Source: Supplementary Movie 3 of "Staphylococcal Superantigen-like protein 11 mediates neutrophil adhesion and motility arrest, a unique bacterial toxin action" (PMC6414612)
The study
The authors use HL60 cells, a human promyelocytic leukaemia line, differentiated with DMSO into neutrophil-like cells (dHL60). They test what SSL11, a protein secreted by the bacterium Staphylococcus aureus, does to the behaviour of these cells in culture.

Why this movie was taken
It shows dHL60 cells given the peptide fMLP (10 µM) without SSL11, as the comparison for a separate movie of cells incubated with SSL11 before fMLP. The cells are in a fibronectin-coated plate on a 37 °C heated stage; the paper says fMLP was added at the edge of the well, but not on which side of the frame that lies. Single panel, grey-scale DIC (transmitted light), with no fluorescent marker. One image every 10 s for 30 min (181 frames). No clock or scale bar is visible in the frames supplied, and the pixel size is not stated.

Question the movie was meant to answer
What do the cells do, in shape and in position, over the 30 min after fMLP is added?

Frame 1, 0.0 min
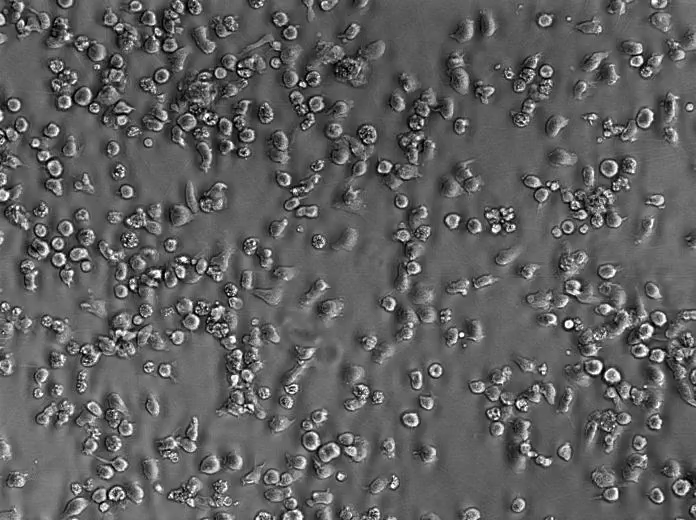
The cells here are neutrophil-like dHL60 cells, resting on fibronectin that their integrins can grip. In neutrophils and dHL60 cells, fMLP binds formyl peptide receptors coupled to Gi. Released Gβγ activates PI3K and Rac, so Arp2/3-driven actin pushes out a broad front, while RhoA and myosin II contract the rear into a uropod. Crawling also requires adhesions to form at the front and let go at the back. The movie asks how this machinery responds without SSL11. Ten micromolar far exceeds the nanomolar affinity usual for this receptor, so after diffusion from the well edge the cells may see either a gradient or near-saturating peptide that raises motility without steering it.

The population starts out mixed. Many cells are round with bright, refractile rims, suggesting weak spreading. Others are already flattened or elongated, some with a broad end and a tapered tail, so part of the population is adherent and polarized at the first frame, through fibronectin contact, basal activity or very early fMLP. Their long axes share no obvious direction. Lumpy, granular cells, alone or in clusters, are probably blebbing or dying, as differentiated HL60 cells are short-lived. One frame cannot show which cells are migrating.

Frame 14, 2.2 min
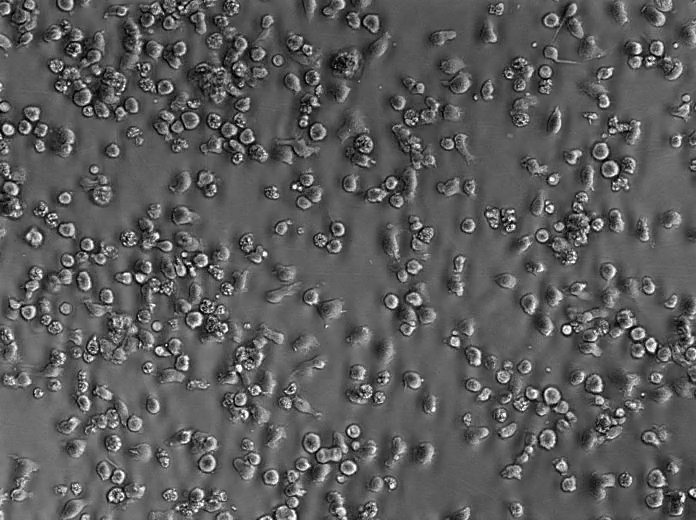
Many dHL60 cells already move and change shape within the first 20 s, so actin protrusion and rear contraction are probably running, through fMLP that has already arrived or through fibronectin and basal activity. Over 2.2 min cells shift by one to several cell diameters and change neighbours, loosening the central file and the ring-like group at lower right. Clumped granular cells and a small bright body nearby barely move, which argues against stage drift, but they may simply be well attached, so they do not exclude a current in the medium. Close neighbours head different ways, yet across the whole field about half of the clear steps go toward the lower left and only about one in seven the opposite way. A shared bias is therefore present from the start, and a gradient or a flow could cause it.

Round shape does not mean a cell is stationary: some bright-rimmed cells travel several diameters while others stay put. The movers may crawl with small contacts and low spreading, or be carried while loosely attached. Near the upper right, cells trail long, thin tethers that appear during the interval, probably rear membrane stretched because adhesions release more slowly than the front advances.

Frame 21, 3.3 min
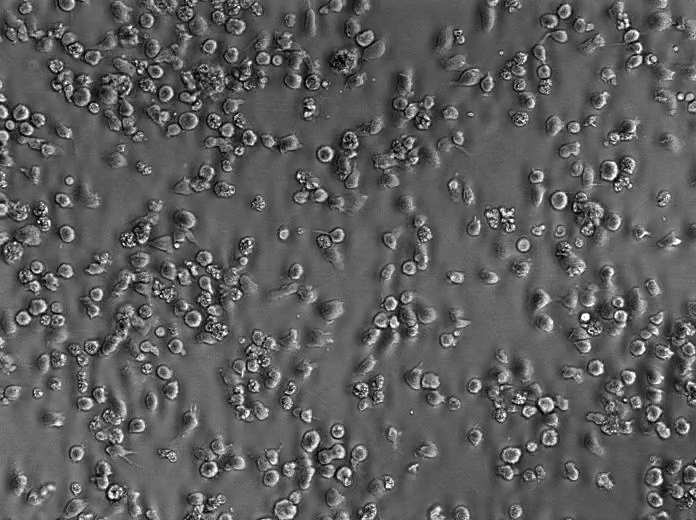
Several dHL60 cells in the lower right now keep a heading for over a minute, and their headings agree. At least three bright-rimmed cells step toward the lower left by about two to four cell diameters, and another above them goes the same way. They are the clearest examples of a bias found across the field, where nearly half of the clear steps go that way and about one in eight the opposite way. A gradient could align them if receptor occupancy is not saturated; a current would do so without any sensing.

With cells of roughly 10–12 µm, that is about 20–40 µm/min, fast for neutrophil crawling, so flow carrying weakly attached cells is a serious possibility. A large round cell and a granular pair between them hardly move, which flow can explain only if grip differs from cell to cell. A small refractile body creeps the opposite way, perhaps pushed or pulled by neighbours.

Elsewhere, some cells carry thin tails or spiky trailing fibres, consistent with active crawling and incomplete rear release. Other round cells stay put, so the response remains uneven.

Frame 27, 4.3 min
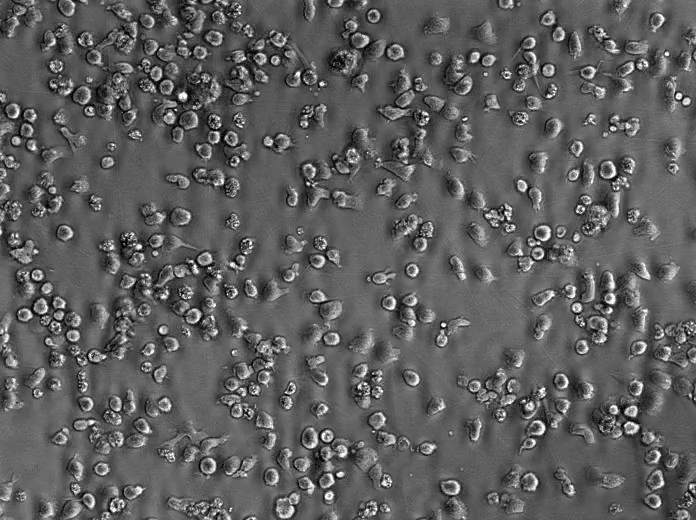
Individual dHL60 cells start and stop at different times while sharing a direction, so cell-by-cell grip or motility decides when each one moves. In the lower right, one large bright-rimmed cell steps down past a clump, then halts beside it from about 3.8 min, while a neighbour keeps going toward the lower left. A third only creeps until about 3.5 min, then covers more than three diameters toward the lower left by 4.3 min, about 45 µm/min if 10–12 µm wide. Across the field more than half of the clear steps now go this way and only about one in twenty the opposite way. Staggered starts do not exclude gentle flow, because each loosely attached cell would go when its own contacts let go; gradient-guided crawling could look similar.

Other cells invest in shape rather than travel. Two flattened cells left of this group become more elongated almost in place, and thin, faint sheets spread beside the lower clump for several tens of seconds. These sheets are probably Arp2/3-driven lamellae gripping fibronectin, without enough rear release to move the body. Granular cells remain largely stationary.

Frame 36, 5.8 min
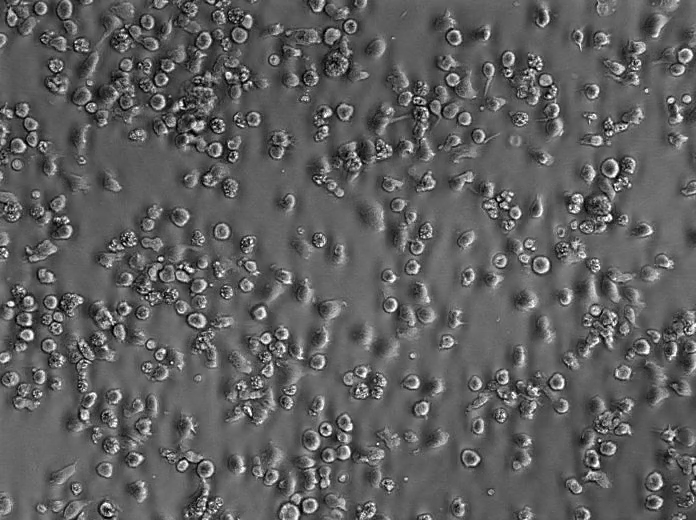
Travel remains intermittent in the dHL60 cells. In the lower right, one large, bright-rimmed cell edges left, pauses from about 4.8 to 5.3 min, then moves about three diameters toward the lower left by 5.8 min. A round neighbour barely moves. The late step is very fast for crawling, probably 60 µm/min or more, so passive sliding after adhesions release is likely for this cell. A bright body seen nearby at 5.7 min, but gone 10 s later, may be a floating cell, which would mean not every displacement is motility.

Flattened cells show clearer active remodelling. The ring-like group opens as elongated cells rearrange around a granular clump that stays put, and elsewhere cells carry thin tails or spiky edges, fitting actin protrusion with slow rear release. Adherent granular clusters probably act as temporary anchors for passing cells. Over the whole field the lower-left bias continues, with nearly half of the clear steps going that way and about one in seven the opposite way. Because weak flow could produce it, the movie still supports shape change better than directed chemotaxis.

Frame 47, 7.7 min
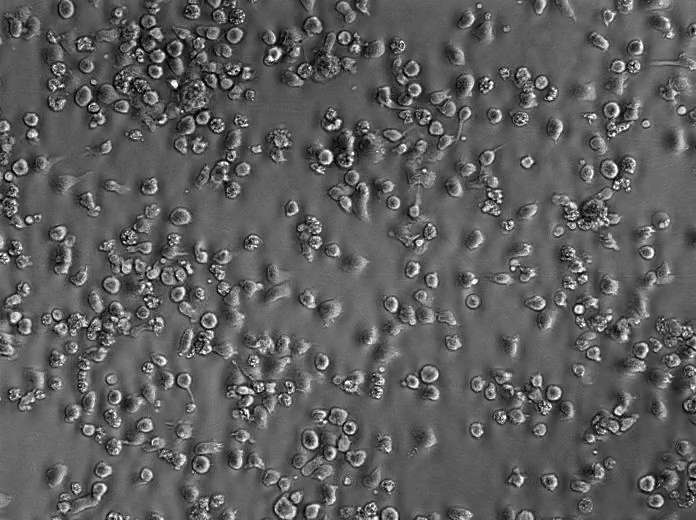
Some dHL60 cells now sustain a heading, which qualifies my earlier stress on stop-and-go travel. In the lower right, a large bright-rimmed cell glides toward the lower left for nearly the whole interval, covering about eight of its diameters. A smaller round cell beside it takes a similar course but covers about three diameters. Two round cells in the group below, and a refractile one beside the central clump, hold their places.

Tiny free specks in the same area glide the same way. They cannot crawl, so a current toward the lower left is present, and unequal speed among the cells probably reflects unequal grip. The large cell stays round with no obvious lamella, and if it is 10–12 µm across it averages roughly 40–50 µm/min, so it is probably carried. Gradient-biased crawling could still add to the movement of others.

Flattened cells give firmer evidence of active actin remodelling. They change outline and regroup around the granular clumps, and by 7.7 min elongated cells border the upper-right clump. Chance contact and adhesion could explain this; attraction by cell-derived signals, as in neutrophil swarming, is only a guess.

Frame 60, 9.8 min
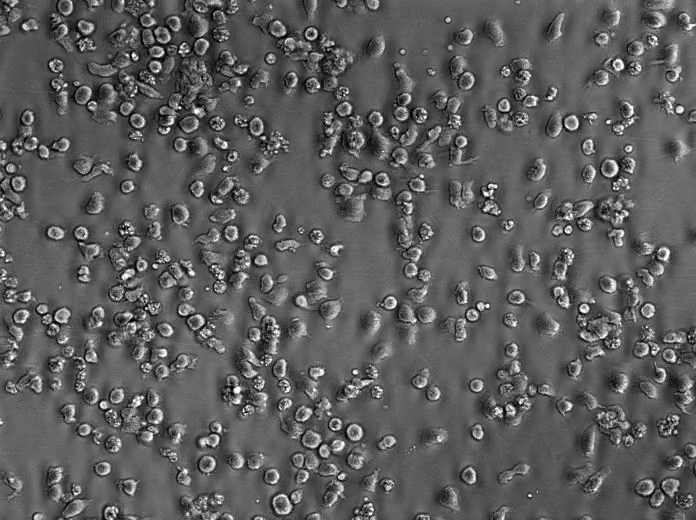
The dHL60 cells keep rearranging, but contacts between them make and break rather than build steadily. By 9.8 min the upper-right clump has loosened and the elongated cells bordering it have spread apart, so the attraction I guessed at looks weaker; temporary adhesion fits better. Meanwhile cells line up below the upper-central group, and more round cells crowd together in the lower centre, through collision and brief cell–cell adhesion or possibly local signals.

Left of centre, a rounded cell with a long, thin tail moves about a diameter and has lost the tail by 8.3 min, probably as myosin II contraction and adhesion release freed its rear. A broad, flattened cell nearby stays put as neighbours pass: spreading on fibronectin does not itself produce travel. Several granular cells and large round cells also hold position. Cells change shape in several directions, but about half of the clear steps across the field go toward the lower left and one in eight the opposite way. Free specks drift the same way, so this bias needs no chemotaxis, and fMLP-stimulated or basal shape change remains easier to support.

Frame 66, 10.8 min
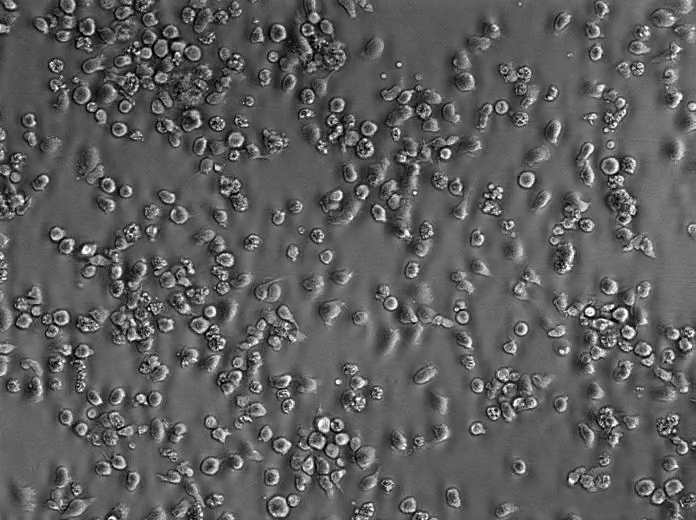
The dHL60 cells are making new contacts faster than they lose them around the granular clump at mid-right. Two bright-rimmed cells to its right come in leftward and downward and join its edge by about 10.5 min, turning the loose ring into a denser, more refractile pack. This qualifies my view that contacts do not build, at least here. Granular, probably dying, cells may hold arrivals by adhesion or attract them by released signals, but two arrivals cannot separate these.

Two other round cells, one left of the upper-right clump and one freed from a short chain near the central granular body, travel toward the lower left for most of the minute. Each covers three to four diameters, roughly 40 µm/min if 10–12 µm wide. Their matching direction and speed, without visible lamellae, keep passive drift as plausible as gradient-guided crawling, although nearby round cells stay put.

Elsewhere the upper-central file breaks up at its lower end, so dispersal continues alongside clustering.

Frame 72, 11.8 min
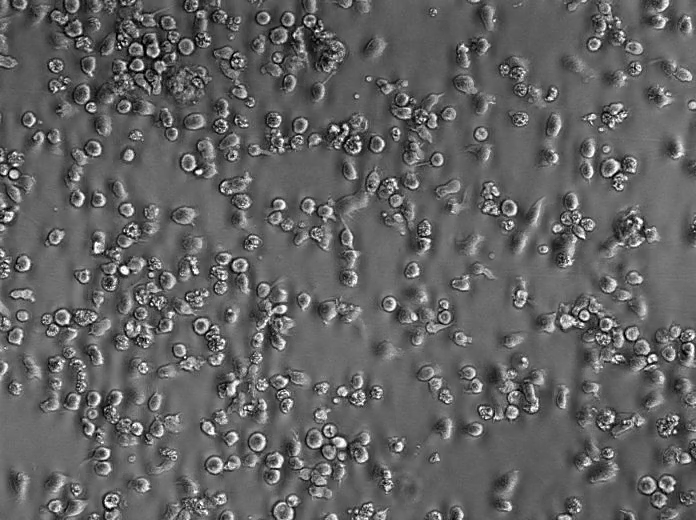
The dHL60 cells keep reorganizing through brief contacts: old groups open while new files form nearby. The upper-central file has broken up, and elongated cells just left of it now form a new one, with a long tether visible at 11.7 min. Left of the lower centre, cells crowd end to end beneath a granular clump that stays put. Probably shared collisions and transient adhesion make these chains; one cell following another's path is possible but untested.

Contacts also yield. A large round cell leaves the lower-central pack and travels left about three diameters, fastest early and slower by 11.8 min, so crowding there was reversible. In the left-hand group, a smaller round cell slips off a stationary neighbour toward the lower left; uneven grip could explain this under either crawling or drift. By contrast, a cell below the upper-central granular clump remains joined to it by a thinning tether, showing actual resistance to separation. Across the field the commonest course is still leftward and down, about three times as frequent as the opposite one, as expected if a weak current moves the least attached cells.

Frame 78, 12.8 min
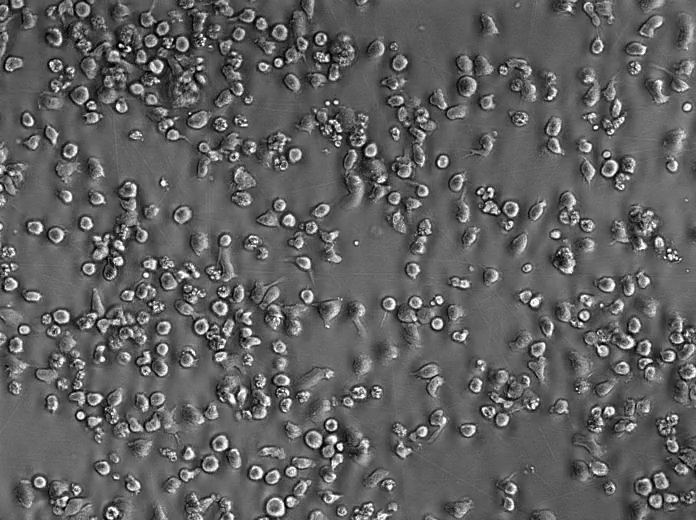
The dHL60 cells dissolve the file that formed left of the upper-central group within about a minute, and the strand of cells left of centre breaks up too, so these chains look like passing contacts rather than stable following.

Flattened cells show the actin machinery most clearly. One near the lower left fans into a ragged, spiky sheet by about 12.3 min, then narrows to thin fibres by 12.8 min while hardly travelling. Arp2/3-driven protrusion probably outran lasting adhesion to fibronectin, so the sheet was pulled back. Nearer the centre, another cell moves left while its long tail points down and away, consistent with slow rear release.

In the lower left-centre, a large round cell slides left about two diameters at a fairly even pace, while similar round cells on either side hold still. Roughly 20–25 µm/min, if 10–12 µm wide, suits crawling, though unequal grip under drift is as likely. Its course fits the field as a whole, where nearly half of the clear steps go toward the lower left and fewer than one in ten the opposite way.

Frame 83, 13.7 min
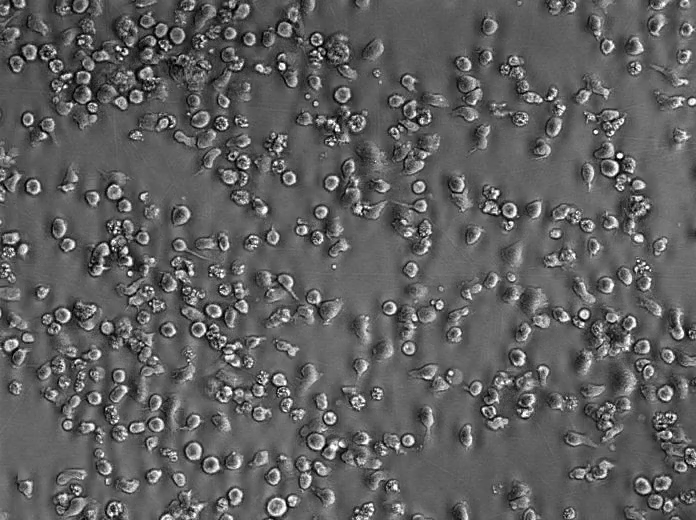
The dHL60 cells left of centre show both sides of crawling: pushing forward and struggling to let go behind. One bright cell leaves contact with elongated neighbours and travels left, drawing out a long tail that is clear from 13.5 min. The tailed cell described earlier moves toward the lower left by about 1.5 diameters and again has a rear fibre at 13.7 min. Such tails fit slow integrin release, though passive pulling could also stretch them. A triangular cell beside it keeps its place, its corners probably adhesion sites.

Lower on the left, the cell that had narrowed to fibres lengthens into a broad strip by 13.3 min, almost in place, so its retraction was one phase of repeated protrusion and withdrawal. Just below, a large round cell creeps, then slides left mainly after 13.3 min while its round neighbour stays put. These movers follow the course of the whole field, where about half of the clear steps go toward the lower left and one in eight the opposite way. Chemotaxis is not needed for this, since a weak current would favour the same course.

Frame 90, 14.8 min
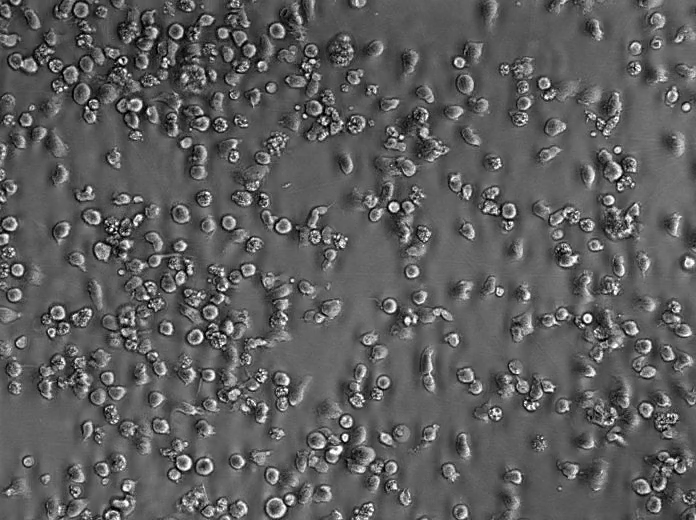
A granular dHL60 cell, probably blebbing or dying, separates from its neighbour in the lower right and moves steadily toward the lower left, covering about three diameters by 14.8 min. It keeps going alone, with no visible lamella, so being pushed by a neighbour cannot explain its whole path. Granular cells are therefore less reliable fixed references than I assumed. The direction matches that of the earlier round movers, which strengthens passive drift of weakly gripped cells as an explanation, although nearby round cells hold still.

Active remodelling is clearer in flattened cells. Left of the mid-right clump, one curves and then fans into a triangular sheet while shifting down. Another, above the clump, spreads ragged lobes by 14.3 min and narrows by 14.8 min, probably Arp2/3-driven protrusion followed by withdrawal.

That clump loosens as rounded cells emerge along its lower edge, so the packing seen at 10.8 min was reversible. Just above, another granular cluster becomes more crowded. Clustering remains local and transient, while displacement keeps a field-wide lean: half of the clear steps go toward the lower left and one in ten the opposite way.

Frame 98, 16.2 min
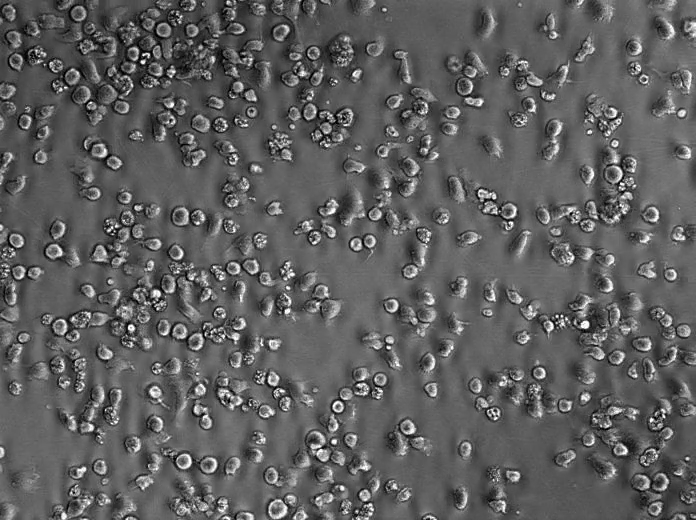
The lone granular dHL60 cell in the lower right keeps moving toward the lower left throughout this interval, covering about another 3.5 diameters and keeping its ragged outline. From about 15.5 min, a bright-rimmed cell leaves the underside of the mid-right clump and takes a similar course, travelling three to four diameters and slowing near the end. If the cells are 10–12 µm wide, their speeds are about 25–30 and 50–60 µm/min. A probably dying cell and a weakly spread round one sharing a heading adds weight to passive drift over chemotaxis. Yet a compact, lobed granular cell close to the first one's path stays fixed, so any drift must act on unequal grip; bleb-driven crawling also remains possible.

Adherent cells still remodel by themselves. Above the mid-right clump, a flattened oval cell draws out into a slanted strip by 16.2 min with almost no travel, probably because actin pushes its ends outward while its fibronectin contacts hold. Polarization and displacement therefore remain separable here.

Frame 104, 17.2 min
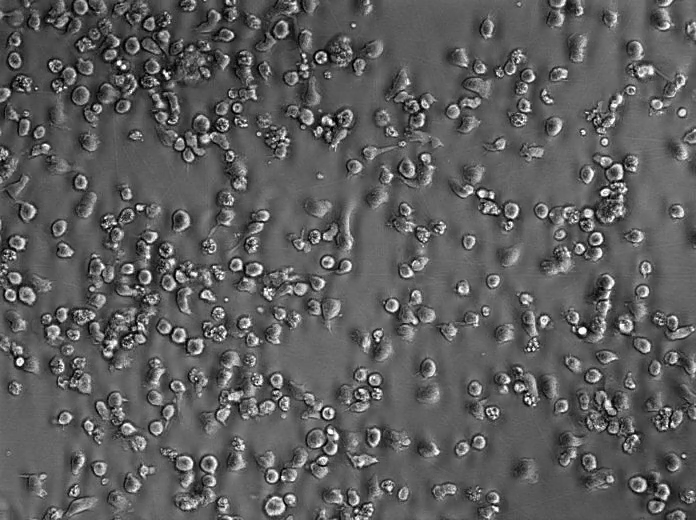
Over this minute, the dHL60 cells show contraction as clearly as protrusion. Left of centre, an elongated flattened cell shortens into a compact crescent almost in place, probably as myosin II contraction outpaces protrusion. Nearer the centre, a broad cell shifts down by roughly one to two diameters and by 17.2 min trails a long, thin tail above it, as expected if its rear adhesions release late. Another cell pulls away from a stationary granular one on a thin tether visible from about 16.8 min, so transient contacts can resist separation.

Three round cells in a row beside a granular clump, and a round pair farther down, hold their places while neighbours rearrange. They are probably adherent despite their shape, which rules out drift carrying every round cell equally. In the mid-right clump, cells line up into a new file by 17.0 min. Tails point several ways, so remodelling is set locally, but displacement is not: about half of the clear steps across the field go toward the lower left and one in eight the opposite way. A free speck gliding that way too points to a current rather than to sensing.

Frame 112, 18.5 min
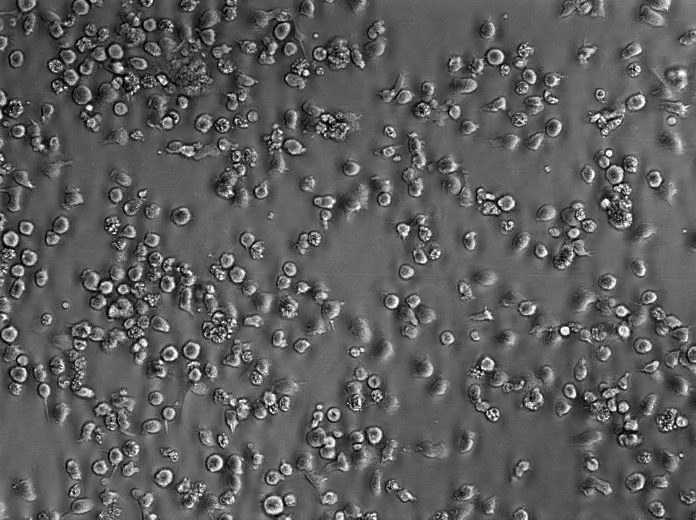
The dHL60 cells keep switching between extending and retracting, and long tails turn out to be a poor sign of travel. The central cell that trailed a long tail has withdrawn it by 17.7 min, probably by rear contraction and adhesion release. In the lower left, a round cell keeps a tail throughout but hardly moves, so its rear contacts probably persist. Nearby, a flattened cell shifts toward a round pair, stops by 17.8 min and leaves a long fibre beneath it, which becomes a faint sheet by 18.3 min. Passive drift toward the lower left would not easily stretch these downward tails, so adhesion probably contributes.

Contacts also turn over. The mid-right file disperses by 18.3 min, while a granular cell closes on its lobed neighbour until they form one larger cluster. The three-cell row beside them breaks as its middle cell shifts about one diameter, so that hold was temporary.

In open space at the upper right, a free speck smaller than a cell glides steadily toward the lower left from 17.8 min, past a round cell that stays put. The medium is therefore moving, and half of the clear cell steps go the same way.

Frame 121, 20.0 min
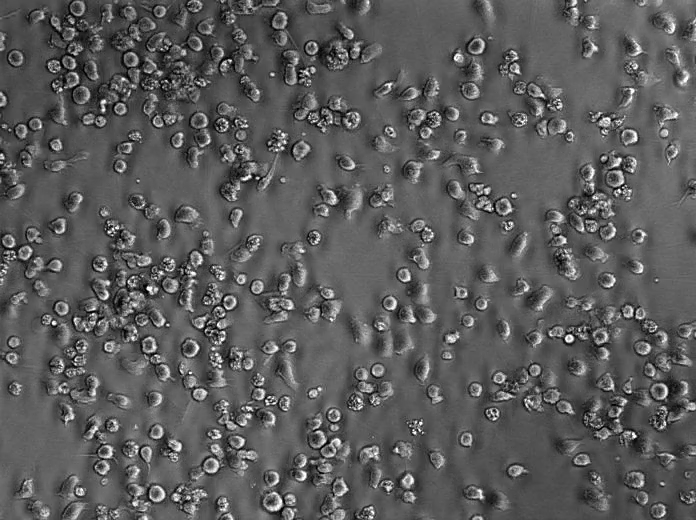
The dHL60 cells break up a granular cluster this time, not only loose files. Left of centre, a tight rosette of granular, probably blebbing cells opens from about 19.0 min and by 20.0 min is strung into a loose column, so cell–cell adhesion holds it only temporarily. Crawling neighbours probably pull it apart, although blebbing could shift the cells themselves. Of two large round cells just below, one holds still while the other creeps about a diameter left from about 19.2 min, as unequal grip in a weak flow would allow.

In the lower left, the round tailed cell meets a flattened neighbour at about 19.0 min. One of the pair then stretches downward into a long tail and shortens to a teardrop by 20.0 min, with its body shifted toward the tail. Contraction against an anchored process probably pulls it along, so a tail does not always mark the rear.

Lower down, a lone granular cell moves about two diameters toward the lower left from 19.3 min. The free speck at the upper right keeps the same course until about 19.7 min, so passive drift is the simpler reading for this cell, and nearly half of the clear steps across the field agree with it.

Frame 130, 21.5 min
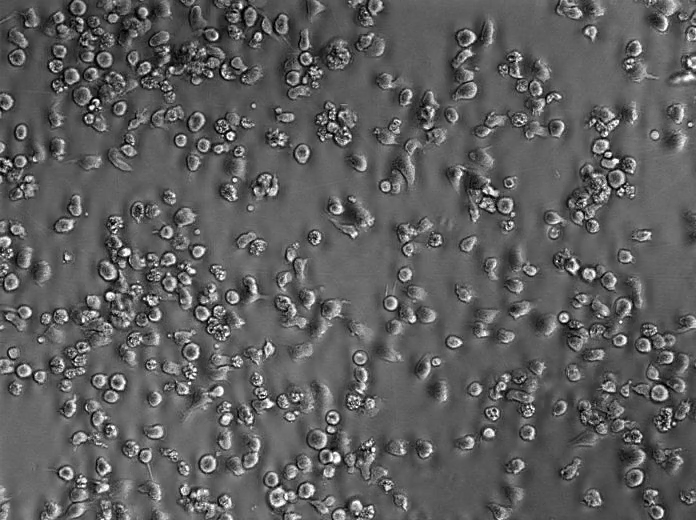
Two unlike dHL60 cells take the same lower-left course again, which keeps passive drift in play. Below the left-hand crowd, one of the two large round cells covers almost three diameters, about 30 µm/min if 10–12 µm wide, then halts by 21.0 min beside two round cells. Its equally round neighbour never moves. The lone granular cell lower down slides about three diameters, slowing until it meets other cells by 21.5 min. Uneven grip under weak flow explains both; active crawling is still possible for the round cell.

The teardrop cell holds its place while its tail lengthens into a thin thread, which by 21.5 min reaches a flattened cell below it. Pulling against an anchored process did not carry it further during this interval. The thread may be membrane drawn out between two cells that stay joined, or a process held by a retained adhesion. Nearby, a flattened cell spreads into a fan with trailing fibres.

Granular cells left of centre and in the upper centre now compact into rosettes, so cluster break-up is reversible.

